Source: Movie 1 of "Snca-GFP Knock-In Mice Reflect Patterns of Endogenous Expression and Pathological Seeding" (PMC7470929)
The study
The authors made a knock-in mouse in which GFP is fused to the C terminus of alpha-synuclein (aSyn) at its own gene, Snca, so the tagged protein is under the native regulatory elements. They test where the tagged protein is found and how it behaves, in normal conditions and after exposure to preformed fibrils (PFFs) of aSyn, a treatment used to model Parkinson's-type pathology.

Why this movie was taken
To follow aSyn-GFP live in PFF-treated cells. Primary neurons (hippocampal, according to the text) from heterozygous Snca wt/GFP mice, with one tagged and one untagged copy, were given 2 μg/ml untagged mouse wild-type PFFs at 10 days in vitro and filmed from 5 days later at 37°C, 5% CO2. Single panel; green is aSyn-GFP made by the neurons. One image every 15 min; the printed clock runs from 0 to 1170 min. Scale bar 10 µm. Arrows mark aSyn-GFP the authors call vesicular; arrowheads mark other GFP signal to compare with it. No untreated culture is shown.

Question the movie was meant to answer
What do the shape, brightness and position of the aSyn-GFP signal do over time in PFF-treated neurons, and do the structures at arrows and arrowheads behave alike or differently?

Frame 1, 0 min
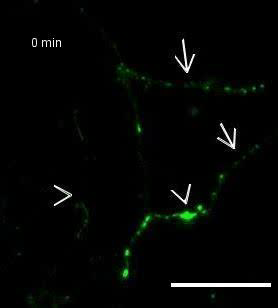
These neurons make aSyn-GFP from one Snca copy and untagged aSyn from the other, so all the signal is the cells' own protein; the added fibrils are dark. aSyn is a small, abundant presynaptic protein that normally exchanges between a soluble pool and the curved membranes of synaptic vesicles, so along an axon it concentrates in boutons. In other PFF-treated primary cultures, seeded aSyn appears at presynaptic sites and in axons by 3 days and in axons and cell bodies by 7 days [PMC8782830]. The film asks whether vesicular protein and such candidate deposits behave differently.

Five days after seeding, aSyn-GFP is already unevenly distributed. At the arrows, thin processes, probably axons, carry strings of dim, submicron puncta, consistent with boutons or vesicle clusters, including ones in transit. At one arrowhead a spindle-shaped body about 2 µm long far outshines them, and the same neurite holds other bright, elongated spots beside a sharp bend, the furthest of them ring-like. The other arrowhead marks a faint, curved thread a few micrometres long, the shape expected of a fibrillar deposit; a second, straighter thread lies further along what looks like the same process.

Shape and brightness alone cannot prove aggregation: a large bouton or an axonal swelling could also concentrate aSyn. Whether each structure moves, exchanges or persists will be more telling.

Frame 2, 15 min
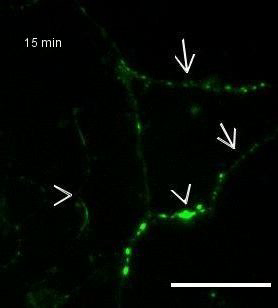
The small aSyn-GFP accumulations are being rearranged within their neurites, while the largest ones hold their place. Beside the bend, two touching bright spots have become one compact spot, its centre less than 1 µm further from the bend. Between the bend and the spindle-shaped body, a dim punctum is now clearly brighter. Fusion, short-range transport of vesicle clusters or exchange with soluble aSyn could each do this, and 15 min between images is too coarse to tell them apart.

The spindle keeps its shape and position, as a deposit or a stable swelling would. The curved thread also keeps its arc, though it looks more continuous. Most bouton-like puncta at the upper arrow stay in register, so vesicular signal is not all mobile on this timescale. Dim axons are more visible everywhere, and a faint process can now be followed beyond the ring-like spot, probably from focus or exposure rather than new protein.

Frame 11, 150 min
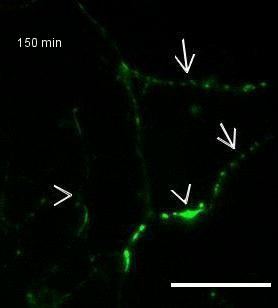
The bright aSyn-GFP bodies stay in their neurite but are being remodelled within it, so lasting in place does not mean being rigid. The two lowest bodies are joined by fainter signal by 90 min, look partly separate again at 120 min, and form one curved, tapering rod about 2 µm long by 150 min, as the lower one draws in toward the upper. Nearer the bend, the compact body draws out a tail from 105 min and ends as two pieces. The spindle's far end lengthens toward its neighbouring puncta, which weakens the earlier impression of a fixed shape. Deformable axonal swellings, or deposits pushed together and apart by transport, could do this; end-to-end contact need not be true fusion.

The second aSyn-GFP thread, further along the process from the curved one, shuttles: it slides about 1.5 µm toward the curved thread by 60 min, is back by 75 min, comes forward again at 120 min and has returned by 150 min. It stays elongated throughout, as if bidirectional motors carried it as one unit. The curved thread slips by only about half a micrometre.

At both arrows the puncta regroup and vary in brightness while remaining small and separate, as expected of vesicle clusters exchanging along axons.

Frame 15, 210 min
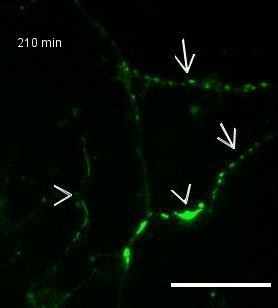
The second aSyn-GFP thread now makes a long run as discrete cargo. It first backs off slightly, by about 0.5 µm, at 165 min, then jumps about 3 µm toward the curved thread by 180 min, pauses, and advances about another 1 µm by 210 min. It stays slender and a few micrometres long. Intermittent motor-driven transport along the axon could do this, probably carrying a stiff filament or an aSyn-coated elongated organelle. Loss of one thread and appearance of another is less likely but possible between images. If it is a deposit, it is not anchored.

The curved thread probably begins to slide too: its near end creeps toward the second thread by 210 min, while a kinked segment becomes visible beyond its lower end, either part of the same thread or other signal in the axon.

The two pieces near the bend draw together by 195 min and form one tapered body by 210 min, while the lowest rod shortens, then shows two lobes again. The spindle stays put, and the arrowed puncta shift by less than about 1 µm, remaining separate. Mobility therefore does not cleanly distinguish vesicular aSyn from candidate deposits.

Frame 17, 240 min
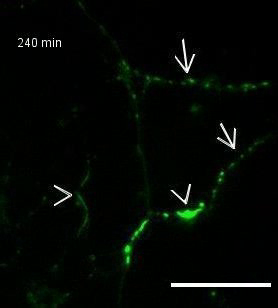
Part of the aSyn-GFP accumulation beside the bend unpacks along its neurite. The tapered body becomes shorter and rounder at 225 min, with a faint tail and perhaps a dimmer centre, then by 240 min is a thin, beaded strand about 2.5 µm long that nearly reaches the lowest pair. Those two lobes separate into distinct spots. Such rapid reversal from compact to extended suggests redistribution of existing protein, probably clustered pieces pulled apart by transport, a loop straightening, or a relaxing axonal swelling, rather than fibril growth.

The two threads close on each other from both sides. The second thread advances a little over 1 µm and now bends, so it is flexible, not the stiff filament I suggested, and it follows the axon's turn. The curved thread is mobile as well: its near end advances almost another 1 µm while its far end lags, leaving a gap of roughly 0.5–1 µm. The kinked segment now looks continuous with it, so the thread is probably being drawn along a sinuous axon.

The spindle stays anchored, while the arrowed puncta shift slightly but remain small and separate, without such elongation.

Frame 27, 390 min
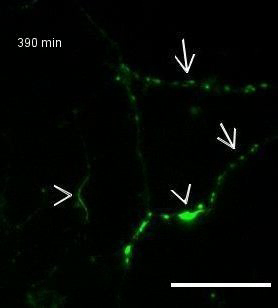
Two slender aSyn-GFP structures slide into contact and stay together. The second thread does not creep steadily: it backs off by about 1 µm at 255 min, advances, backs off again at 300 min, then moves in so that by 330 min the two form one bent line, over 5 µm long, that persists to 390 min. The curved thread moves as well. Its far end is drawn in by about 2 µm by 285 min and its outline changes from an arc to a slanted line, as a flexible thread would look when pulled round the next turn of a sinuous axon. From 285 min it holds still. The meeting therefore results from two motile structures, probably both motor-driven, and end-to-end contact or overlap is likelier than fibril growth, though this resolution cannot exclude joining. The kinked lower segment fades as the curved thread leaves that stretch.

Beside the bend, aSyn-GFP repeatedly compacts, splits and stretches, and the lowest pair merges around 315 min and partly separates again. This reversibility argues against steady deposit growth and favours pieces jostling within a deformable axon. The spindle stays anchored, but its narrow tail now runs past the neighbouring round spot, suggesting the two are distinct.

Puncta near both arrows regroup and vary in brightness, remaining small.

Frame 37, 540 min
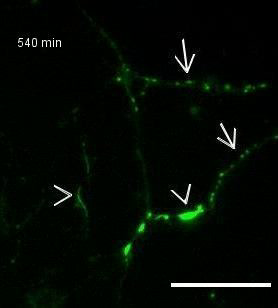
The two aSyn-GFP threads come apart, so their long contact was not stable joining. They still form one bent line at 465 min. A gap then opens, clear by 510 min, and by 540 min the second thread lies over 2 µm back the way it came, still slender, while the curved thread keeps its place and roughly its arc. Reversal suits bidirectional motor transport along the axon, with end-to-end contact or overlap as the earlier link. An axon shifting in focus is a weaker alternative.

Beside the bend, the body strings out into beads, reaches the bend at 435 min, then shortens to a compact spot as a curved strand appears next to the punctum beyond the bend from 465 min. Part of it probably slipped round the bend. The lowest lobe fades by 540 min, merged, moved or defocused.

The spindle remains anchored, but its tail now ends at the neighbouring spot, so I can no longer call them distinct. Arrowed puncta regroup but stay small.

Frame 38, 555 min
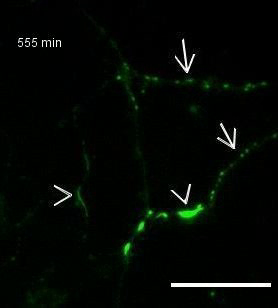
The system is nearly quiet over these 15 min, and the pause is informative. The second aSyn-GFP thread stays where its retreat left it, slender and still separated from the curved thread by over 1 µm. The separation therefore outlasts a single image, and the stop-and-go pattern continues, as expected if motors engage only intermittently. The curved thread keeps its arc.

The clearest local change is in the short strand beyond the bend, which draws up from a wavy line into a tighter hook ending at its brighter punctum. aSyn-GFP there is probably being bent or compacted within the axon, though a slight tilt or change in focus could look similar. The two bodies on the other side of the bend remain separate and elongated, so their frequent remodelling also has pauses.

The spindle and its tail hold, and the arrowed puncta keep their spacing. Over one interval, then, vesicular and candidate deposit signal can be equally still.

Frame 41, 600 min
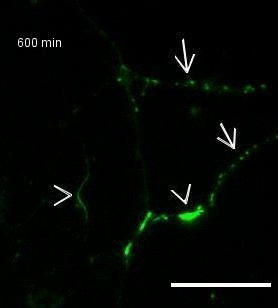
The second aSyn-GFP thread returns to the curved thread, so contact between them is repeatable as well as reversible. It advances about 1–1.5 µm by 570 min, closing the gap, and the two form one sinuous line through 600 min. This fits a bidirectionally transported structure stopping again at the same place, where the axon turns or the curved thread blocks it. Overlap or touching ends remains likelier than growth, since the second thread's far end moves in the same direction.

Beside the bend, the compact body stays separate until 570 min, then lengthens by 585 min and becomes a slender rod about 2 µm long, continuous with the bend punctum by 600 min. The lowest body stretches briefly, then partly shortens. Beyond the bend, the hook loosens again, so its tightening was not lasting compaction.

The spindle stays anchored, and its tail again looks partly separate from the neighbouring spot. Arrowed puncta regroup slightly but remain small.

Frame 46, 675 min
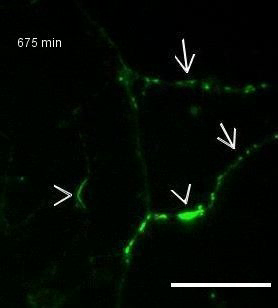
The two aSyn-GFP threads slide alongside each other, and this time the curved thread clearly moves. From 615 to 645 min its far end withdraws by over 1 µm toward the second thread, and by 660–675 min the joined line has shortened from about 5–6 µm to little over 3 µm. The remaining arc brightens by about 40% while total signal along the process does not fall, as expected if two flexible filaments or elongated organelles now lie side by side in one axon instead of one being lost to focus. One thread folding back remains possible. Neither thread is thus a fixed barrier to the other. A faint line still runs above the arc, and a dim spot that has sat beside this stretch since early in the film makes its lower end look forked.

Beside the bend, the rod detaches from the bend punctum at 630 min, then stays linked to it by a thin strand. The lowest body opens briefly into a ring at 615 min and is two-lobed from 630 min onward, consistent with clustered pieces or a loop being pulled along the axon. The strand beyond the bend shortens into a rod.

The spindle remains anchored. Arrowed puncta shift slightly, some aligning into short streaks, but none makes a comparable rearrangement.

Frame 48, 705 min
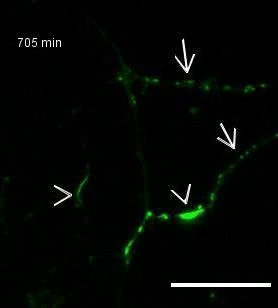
Beside the bend, aSyn-GFP is probably redistributing along the axon toward the bend. The rod next to it becomes two-lobed by 690 min and a smaller compact spot by 705 min, while the bend punctum turns rounder and clearly brighter. Because dim axons fade over the same interval, focus or exposure alone is unlikely to explain that gain; transfer of a piece between them fits, although the move itself is not resolved. Beyond the bend, the short strand stretches thin, then curls into a hook again. The lowest two lobes draw into one tapered body, so compaction and stretching continue side by side.

The overlapping threads begin to shift: the brightest segment now reaches about 0.5–1 µm further back along the second thread's earlier path, and the lower arm dims. The second thread is probably sliding out again, though defocus of the lower arm could contribute.

The spindle stays anchored and looks more continuous with its tail. Arrowed puncta remain small, with only slight regrouping.

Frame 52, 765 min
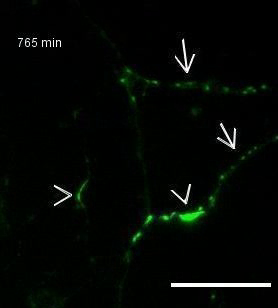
Transport of aSyn-GFP toward the bend speeds up and becomes steady. Over the previous 12 h the bodies jostled back and forth, with their rear edge gaining only about 2 µm toward the bend; it now gains well over 1 µm in 45 min. The lowest body splits at 720 min, re-forms a rod by 735 min, then travels as a two-lobed pair, leaving only faint signal behind. The spot ahead of it moves a similar distance, reaching the bend by 765 min. At 750 min the bend punctum is smaller and a new spot lies just beyond it, so material probably passed round the bend. The hook there also opens, sending a strand almost to the spindle. Net motor-driven transport fits well; diffusion or growth would not easily advance several bodies together.

The spindle stays put, slightly blunter at its near end, with no visible merger. The threads remain overlapped, their brightest part back in the arc, so I was premature in suggesting the second was sliding out. Arrowed puncta shift only slightly.

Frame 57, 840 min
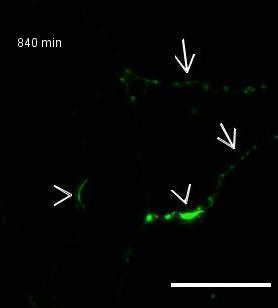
The net transport toward the bend completes: the trailing aSyn-GFP pair catches up with the body ahead of it and the two pack together. The pair contracts and advances by 780 min, stretches into beads reaching the bend by 795 min, touches the leading body by 810 min, and forms one compact, roughly round spot by 840 min. That is about 2 µm in an hour, whereas GFP-tagged aSyn particles in other hippocampal axons run at about 1.9 µm per second between pauses [PMC2830200]. Brief motor-driven runs with long pauses, or drag on a bulky load, are therefore likely. The axon behind is left with only faint signal. The bend probably slows passage, gathering existing pieces; this need not be fusion or fibril growth.

The spindle stays anchored and unmerged, and the overlapped threads hold their arc. Arrowed puncta largely keep their spacing; they dim abruptly at 840 min together with every other thin axon and the background, so focus or exposure is likelier than protein loss.

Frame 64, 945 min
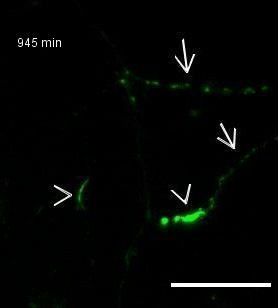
The compacted aSyn-GFP body passes the bend and closes on the spindle, which supports the idea that the bend delays bulky cargo without trapping it. It pauses there until 870 min, then at 885 min pulls out a streak about 1 µm long toward the spindle while its bulk is still at the bend. By 900 min it has gathered itself about 1.5 µm further on and, rounded, stays nearly still. It therefore deforms to get through: front first, rear following, as a pulled chain of pieces or a flexible, looped filament could, then a stall. The punctum ahead stretches into a wavy strand by 900 min and contracts against the spindle by 945 min. The spindle holds its place and may be acting as an obstruction where pieces collect; contact need not mean fusion.

With the body gone, faint processes run from the bend in both directions besides the spindle's, so it may be an axon branch point or crossing.

The overlapped threads straighten slightly at 900 min, then regain their arc. At the upper arrow some puncta draw together into a bright streak about 1 µm long, while those at the lower arrow blur; neither set travels comparably.

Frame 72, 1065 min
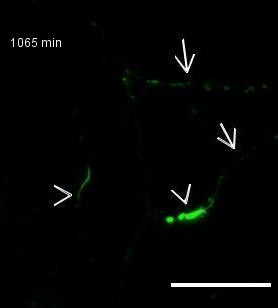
The overlapped aSyn-GFP threads move together, back along the second thread's earlier path. The line starts to straighten at 960 min; by 990 min it is kinked and both ends of its bright part have shifted about 1 µm. It then relaxes into a smooth S that persists to 1065 min. Because the bright part keeps its length of nearly 3 µm and the S repeats the course both threads followed earlier, the axon probably sets the shape and the bundle slides through it as one piece. A short pull followed by elastic relaxation would fit flexible filaments or tubules moved by motors. The faint line left beside the arrowhead may be a piece that stayed behind.

The compact body creeps about 0.5 µm toward the spindle, briefly flattening, while the punctum ahead packs closer against the spindle. The spindle holds, and the gap between body and punctum stays open, so no merger is seen.

Upper-arrow puncta keep their places, including the short streak. Those at the lower arrow nearly vanish as other dim axons fade, probably through defocus.

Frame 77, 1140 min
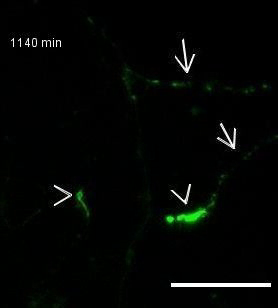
The threads at the left arrowhead reverse again, and their aSyn-GFP finally curls up. The S-shaped line slides forward by 1080–1095 min, becoming an arc beside the arrowhead. By 1110 min it has extended about another 1 µm past its lower bend, where it pauses through 1125 min. At 1140 min its lower end is still there, but the trailing part has become a bright loop under 1 µm wide with a tail of about 2 µm. Loop plus tail could hold roughly the earlier length, so a flexible thread probably buckled or coiled as motors pushed its rear against a stalled front. One of two overlapped threads folding, or an aSyn-coated tubule rounding up, are alternatives.

The compact body, neighbouring punctum and spindle hold their places with the narrow gap still open, so crowding there has not led to merger.

Lower-arrow puncta reappear along their former path, supporting defocus over protein loss. At the upper arrow most puncta hold still and the streak, now a little over 1 µm long, persists; none curls or travels comparably.

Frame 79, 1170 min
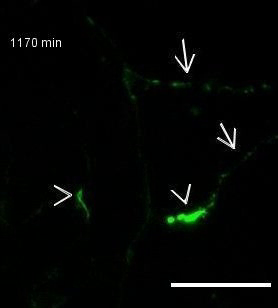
The aSyn-GFP thread at the left arrowhead starts to relax from its coil while its lower end stays almost where it was. The loop narrows by 1155 min and by 1170 min is a slim hook above a tail of about 2 µm. Elastic relaxation after compression would fit a bent filament or tubule, although a loop turning edge-on would look similar. Either way, the coil was not a settled, compact end state.

The round body, its neighbouring punctum and the spindle hold their places, with the narrow gap still visible. The body now shows a dimmer centre, perhaps a small loop or aSyn-GFP around an unlabelled core, but focus could also produce this.

Arrowed puncta shift only slightly. Over the whole film most of them have stayed small and near their starting places, though at the upper arrow some gathered into a streak over 1 µm long. They differ from the arrowhead structures less in whether they move than in how: the threads and bright bodies travel micrometres, bend and remodel as larger units, while the spindle stays anchored as it lengthens at both ends. That suits flexible aSyn assemblies within axons, but without an untreated culture or aggregate marker their fibrillar nature remains an inference.

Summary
ASyn-GFP, made by the neurons from the native gene, occurs here in small axonal puncta, probably boutons and vesicle clusters, and in larger bodies and threads that could be templated by the dark PFFs. Both forms are present at 0 min. Most puncta at the arrows make only short shifts and stay small, though some at the upper arrow gather into a streak over 1 µm long after about 870 min. The spindle at one arrowhead stays anchored while it lengthens at its ends. Bright bodies beside the bend repeatedly split, stretch and compact while drifting slowly toward the bend, about 2 µm in 12 h. After about 705 min they advance faster, pack into one body by 840 min, stretch round the bend at 885 min and stall near the spindle, leaving the axon behind with only faint signal. At the other arrowhead, two threads slide along one sinuous axon. The second shuttles, jumps about 3 µm by 180 min and meets the curved thread by 330 min, after the curved thread has itself slid about 2 µm toward it. The second retreats by 510–540 min, returns by 570 min, and the two overlap by 660 min as the curved thread moves again. Together they slide back about 1 µm at 990 min, forward by 1110 min, curl at 1140 min and partly relax by 1170 min. Intermittent, bidirectional motor-driven transport would explain much of this.

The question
The movie answers this partly. Arrowed puncta and arrowhead structures behave differently, but not simply as mobile versus fixed. Most puncta keep their size and approximate spacing (0, 240, 600, 1170 min); their dimming at 840 min, shared by all thin axons, and the fading at the lower arrow around 1065 min, which partly reversed, are probably focus or exposure. The spindle stays in place, while nearby bodies gather beside it (compare 600, 840 and 1170 min); its core is near the top of the display range, so whether it gains brightness cannot be judged. Both threads travel, bend and curl as elongated units (240, 600, 990, 1140 min). With 15 min intervals, fast vesicle movement is missed. Without untreated neurons or an aggregate marker, neither PFF dependence nor fibrillar identity is shown.

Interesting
First, bright bodies collect beside the spindle after 705 min. The spindle may obstruct bulky cargo and so enlarge an accumulation without fibril growth. The gathering is clear; obstruction is a guess. Faster imaging with labelled lysosomes and mitochondria, plus brief microtubule disruption, would test it.

Second, both threads reverse, overlap and coil, and their shape follows the axon's turns, so they are flexible and contact did not visibly lock them together. They may be aSyn filaments, aSyn-coated tubules, or another carrier: in other neurons aSyn is carried together with short, mobile tubulin fragments [PMC5703968], although short fragments there had a median length near 1 µm, less than these threads. I am fairly sure of the movement, unsure of the identity. Correlative electron microscopy would separate these, and FRAP would show whether their aSyn exchanges.

Third, some bodies look ring-like (0, 615, 1170 min). They could be filament loops, or aSyn-GFP around an unlabelled core such as an organelle or PFFs. Confidence is low, because the rings are near the resolution limit. Super-resolution imaging with dye-labelled PFFs and a lysosomal marker would distinguish them.

